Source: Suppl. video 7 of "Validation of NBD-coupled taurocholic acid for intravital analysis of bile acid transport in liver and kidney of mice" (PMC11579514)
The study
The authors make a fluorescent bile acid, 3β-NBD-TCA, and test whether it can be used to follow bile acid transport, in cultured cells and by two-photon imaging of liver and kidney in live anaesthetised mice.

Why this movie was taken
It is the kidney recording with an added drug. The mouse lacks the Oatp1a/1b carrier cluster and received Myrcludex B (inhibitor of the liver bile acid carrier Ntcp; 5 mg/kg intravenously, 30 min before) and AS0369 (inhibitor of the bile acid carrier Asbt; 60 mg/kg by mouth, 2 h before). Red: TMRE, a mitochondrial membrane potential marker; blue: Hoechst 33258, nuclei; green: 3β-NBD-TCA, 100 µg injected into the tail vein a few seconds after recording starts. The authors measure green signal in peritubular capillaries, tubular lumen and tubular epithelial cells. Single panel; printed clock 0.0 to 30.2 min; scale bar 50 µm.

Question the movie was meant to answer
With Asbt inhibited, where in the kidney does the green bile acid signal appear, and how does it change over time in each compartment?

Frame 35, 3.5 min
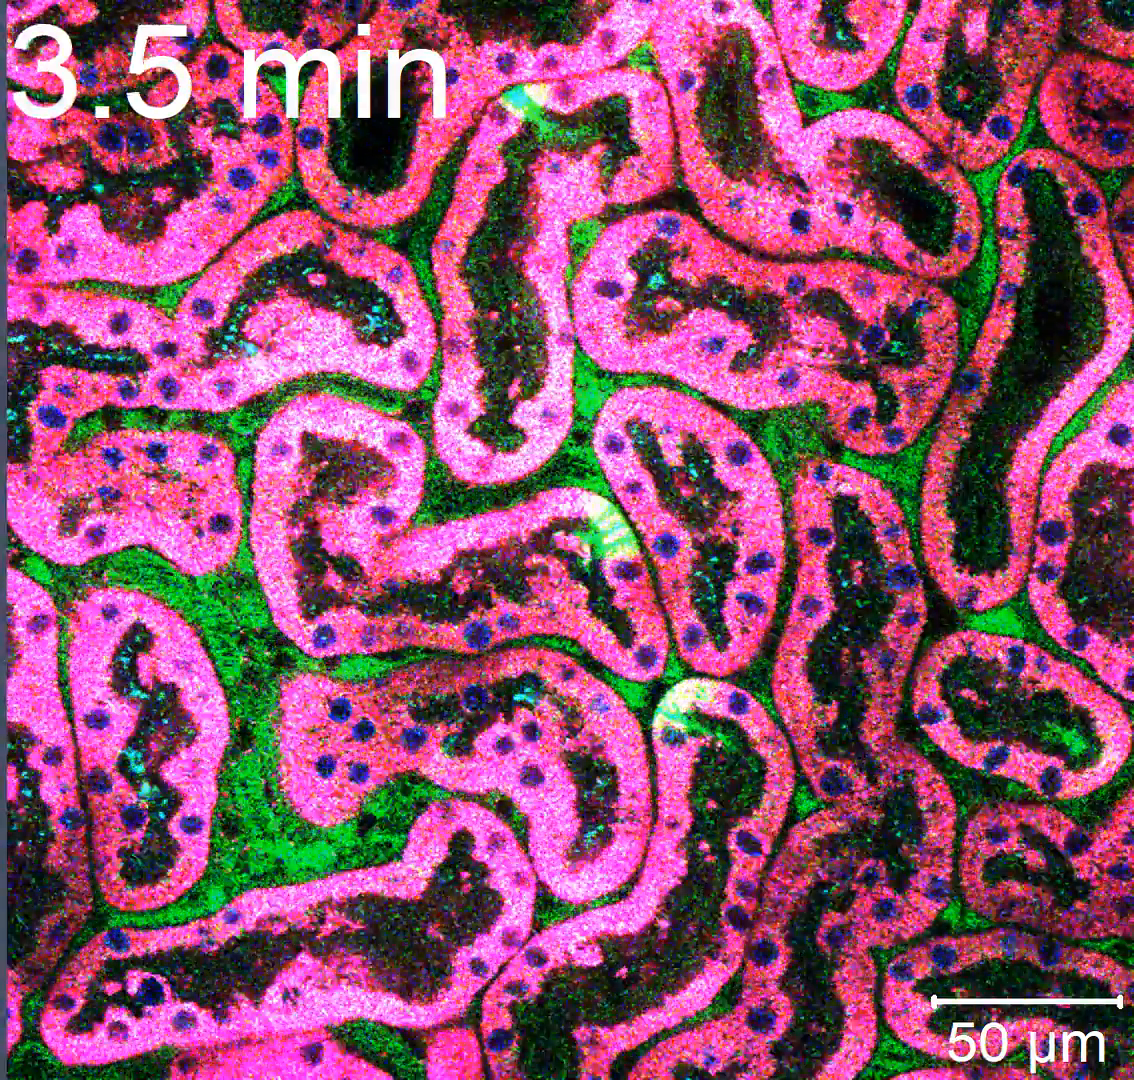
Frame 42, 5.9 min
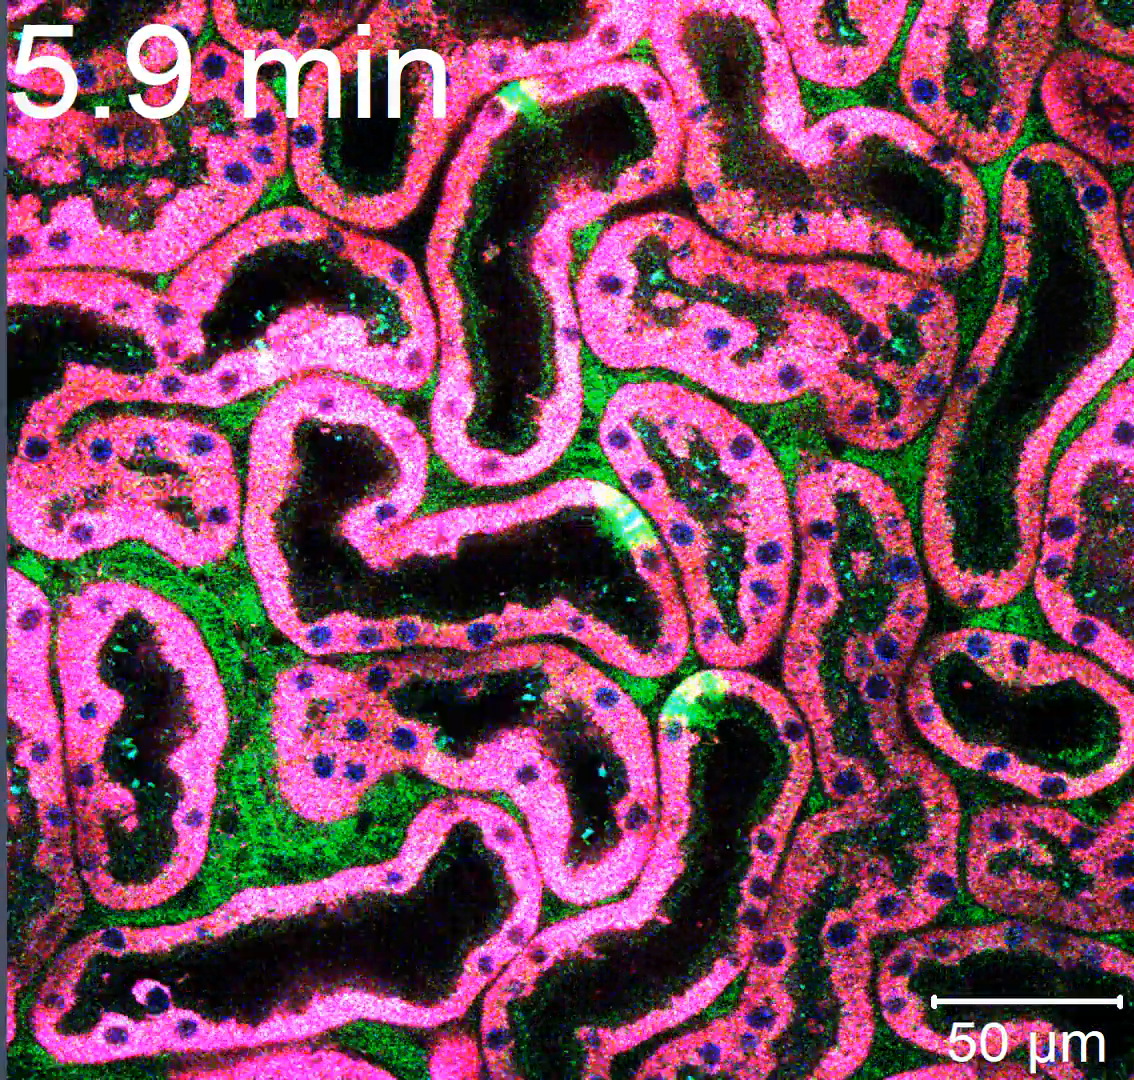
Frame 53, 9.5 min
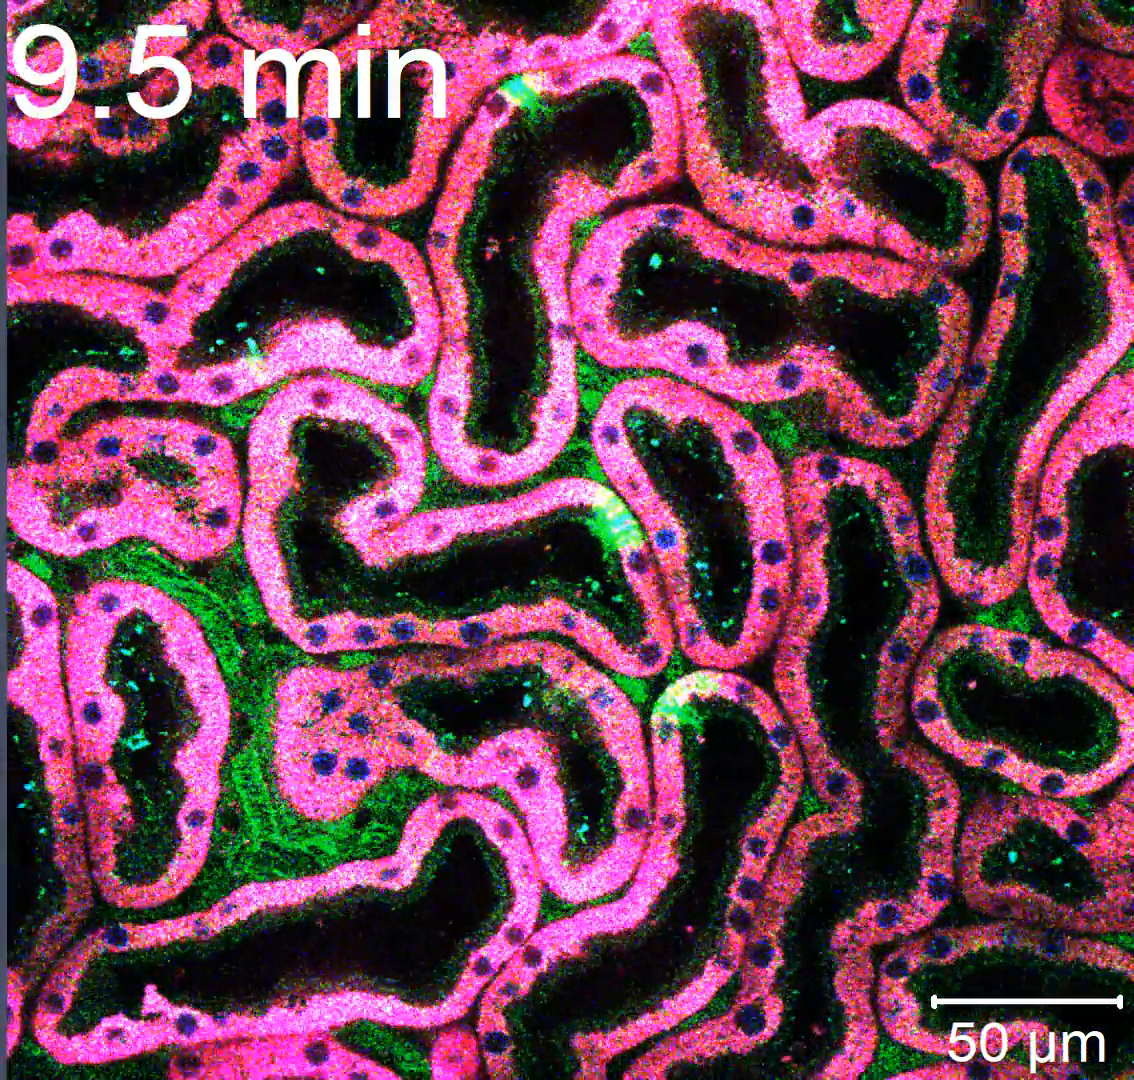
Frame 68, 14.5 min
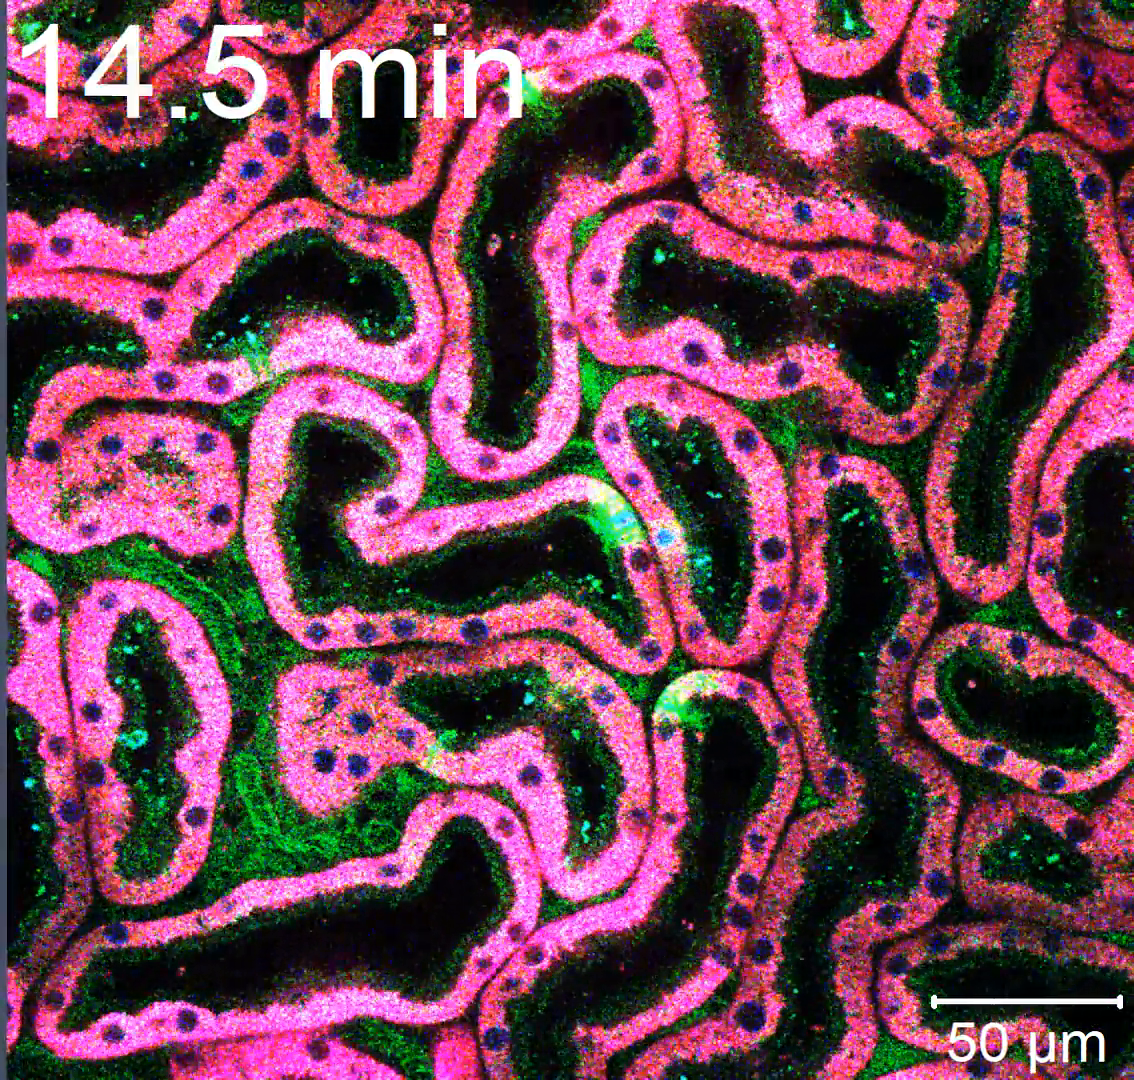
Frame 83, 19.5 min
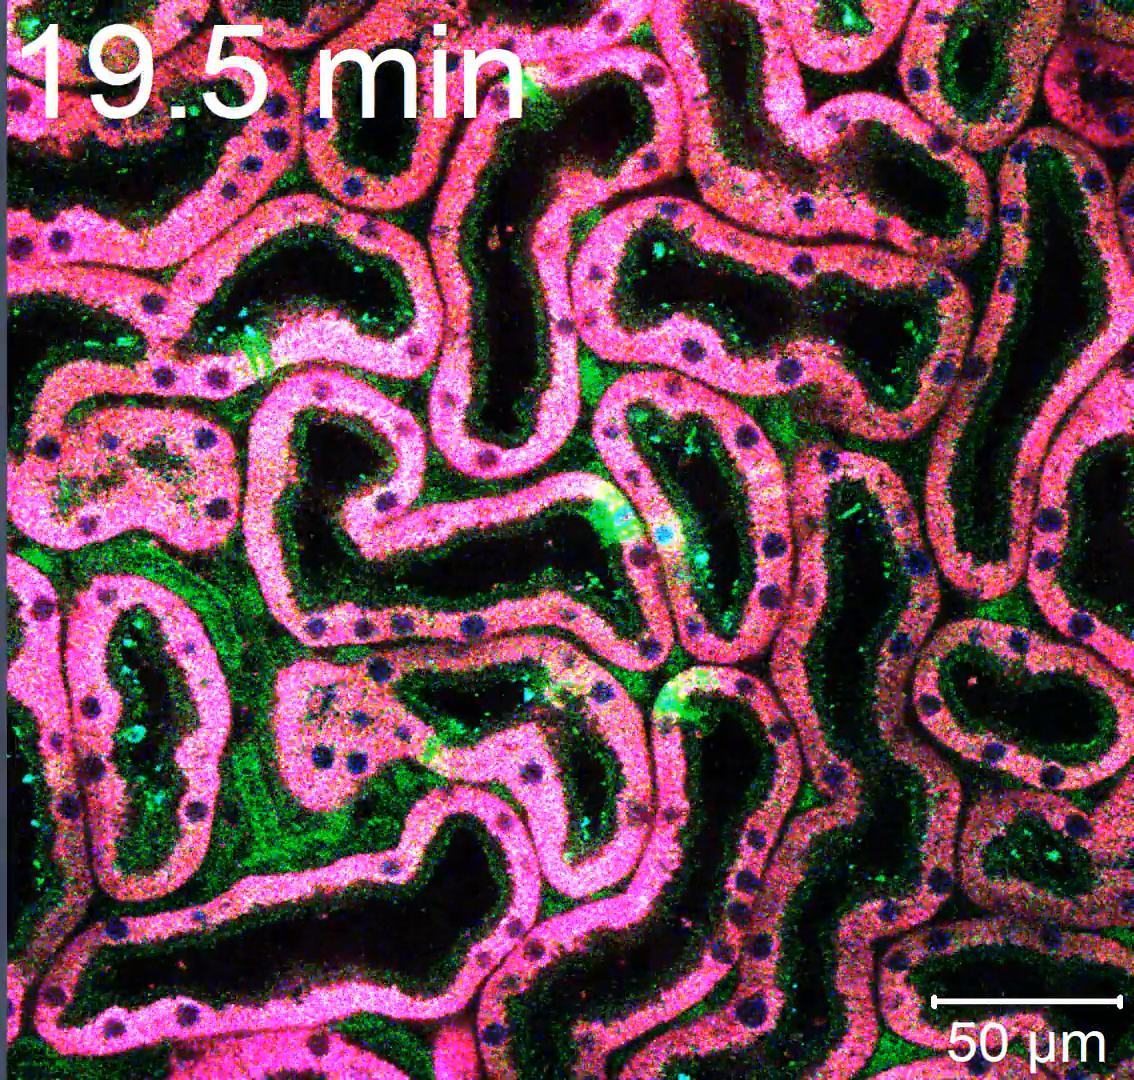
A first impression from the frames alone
Base-to-apex NBD stripes may be the interlocking processes of one dye-filled cell between intact neighbours. Seen: NBD stripes alternate with TMRE-rich strips across the wall; at the tubule bend the signal is solid with its nucleus in view and becomes striped when the plane shifts at 3.5 min; in the oval tubule one thin line appears around 22 min and becomes several. Established: proximal tubule cells interdigitate laterally through deep processes. Inference: a solid centre and striped edge is what a leaky cell would show if its processes interlock with TMRE-bearing neighbours. Dye in infoldings between mitochondria, or in opened lateral spaces, would look similar; the last would mean a paracellular route for the bile acid.

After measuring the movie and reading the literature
Striped dye-filled patches suggest interlocked dying kidney cells
In one live mouse kidney movie, four patches of tubule wall show wall-high stripes that lack mitochondrial signal and hold green bile acid dye, between strips that keep the signal; one dying cell interlocked with healthy neighbours fits best, but only one of the four patches could be tied to a visible nucleus.

First, what could not be done: the file is one clipped colour plane, with no z-stack, membrane label or lateral-space marker. That stripes belong to one cell and the strips between to neighbours stays an inference.

Proximal tubule cells carry tall side ridges that fit between those of their neighbours (established). The first reader proposed that striped green patches show this around a leaky cell.

Stripes without the mitochondrial signal TMRE are present in 4 of 4 named patches, running from base towards lumen and a few microns apart. Green alternates oppositely to TMRE in only 2 of 4, the oval and small tubules. At the L-bend and upper-left wall green is nearly even, and the colour exaggerates the pattern.

The L-bend gives the only direct link to a cell. A bright-nucleus gap without TMRE was there before any dye, filled, and turned striped when the plane jumped at frame 35. Its TMRE loss therefore preceded the dye.

In the oval and small tubules the order is different: green is higher at stripe positions while TMRE is intact, then TMRE falls, in the oval from 228 at 19 min to 95. Two of two oval components halve within 1.3 min, and three of five small-tubule components within 0.7 min; the other two, likely edge pieces, halve earlier. A nucleated cell across the oval lumen gains green and then loses TMRE over the same minutes. One cell per patch would give this timing.

Several results weaken the reading. Raw green contrast in the oval vanishes at the end (163 against 164), and dye also rises between stripes (43 to 95 after correction). The strips' steady TMRE is partly selected. The nucleated cell later loses green while oval stripes do not. Upper-left timing is unreliable. Another bright patch keeps TMRE. Slow drift continues.

Neither other kidney movie shows stripes (0 of 2), but without comparable leaky cells noticed there they cannot test geometry. TMRE loss with retained green occurred in 3 of 4 hand-placed boxes, 2 of 70 random boxes here and 0 of 70 in each other movie.

I keep interlocking as the best reading at about 65%, with infoldings in one cell second and lateral spaces third. Cause of cell failure is untested: dye, drugs, light and surgery are all possible.

Figure 9 prints the patches without comment in the passages read; Figure 7 was not opened. The nearest opened anatomical paper, PMC7954811, names the interdigitating processes; what remains is a live, striped view and its timing in one mouse. My searches found no such view, but cover only the open collection.

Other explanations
Infoldings or mitochondrial columns inside one cell, about 20%. For: base-to-apex mitochondrial columns are established; green also rises between stripes. Against: bright strips persist beside stripes that fall to 95, though the strip mask is selected late. Dye-loaded TMRE-positive walls in video 6 are not striped, but those cells are not failing, so this is weak.
Opened lateral spaces (paracellular), about 10%. For: stripes reach base and lumen; no dextran was used. Against: stripe green (172-236) exceeds the one interstitial/capillary box sampled (91-112), and oval stripes brighten while it is flat or falling. That box is crude and its identity was not checked; bleed-through inflates stripe green.
Artefact or slow plane drift, about 5%. Noise is unlikely: registered averages sharpen the stripes. Drift is not excluded as a cause of some late appearance: vertical movement totals about 13 pixels over frames 46-115. TMRE loss alone is a selection effect (random boxes drop by medians of 103, 114, 76 in main, video 5, video 6). TMRE loss with retained green: 3 of 4 hand-placed boxes (small2 failed; L-bend not run) against 2 of 70 random boxes in main, one of them on the small-tubule patch, the other not located, and 0 of 70 in each of videos 5 and 6. My first report wrongly gave 2 of 4 for this test.

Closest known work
Nearest opened: PMC11579514 (source): same movie; patches visible in Figure 9, not discussed in the passages read. Left as new: the stripe pattern and the timing in it.
PMC7954811 (opened; one passage matched): interdigitating basal processes of mouse proximal tubule cells, disturbed in Camsap3 mutants. Same: the anatomy. Differs: not a live dye-filled cell.
PMC12657750 (opened at passages): same group; bile acid enrichment via Asbt leads to proximal cell death in cholestasis. Differs: bile-duct ligation; no stripes in the passages read.
PMC8166722 (opened at passages): intravital TMRE kidney, toxin taken up by some tubule cells; no stripes in the passages read.
PMC8050301 (opened at passages): intravital ischaemic tubule injury; no interdigitation hit.
PMC1810561 (opening of abstract only): ethidium homodimer marks necrotic proximal cells; nuclear, no processes mentioned.
Lateral interdigitation is textbook knowledge; no open 3D paper was found.

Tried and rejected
A generic dark-line detector also counted nuclei and borders, so a green condition was added. TMRE drop at late-dark pixels is large by selection alone and is not used as evidence. Upper-left timing is rejected as unreliable. The small2 patch gave one dark band, not stripes, and failed the box test. A further bright patch at the tubule bend fills with green yet keeps most of its TMRE and is not clearly striped, so not every filled patch follows the sequence. The first small-tubule crop missed the patch. One guessed paper id was not in the open collection. Withdrawn from the first report: that isolated cells show an uptake route AS0369 does not block, and that neighbours are spared in general.

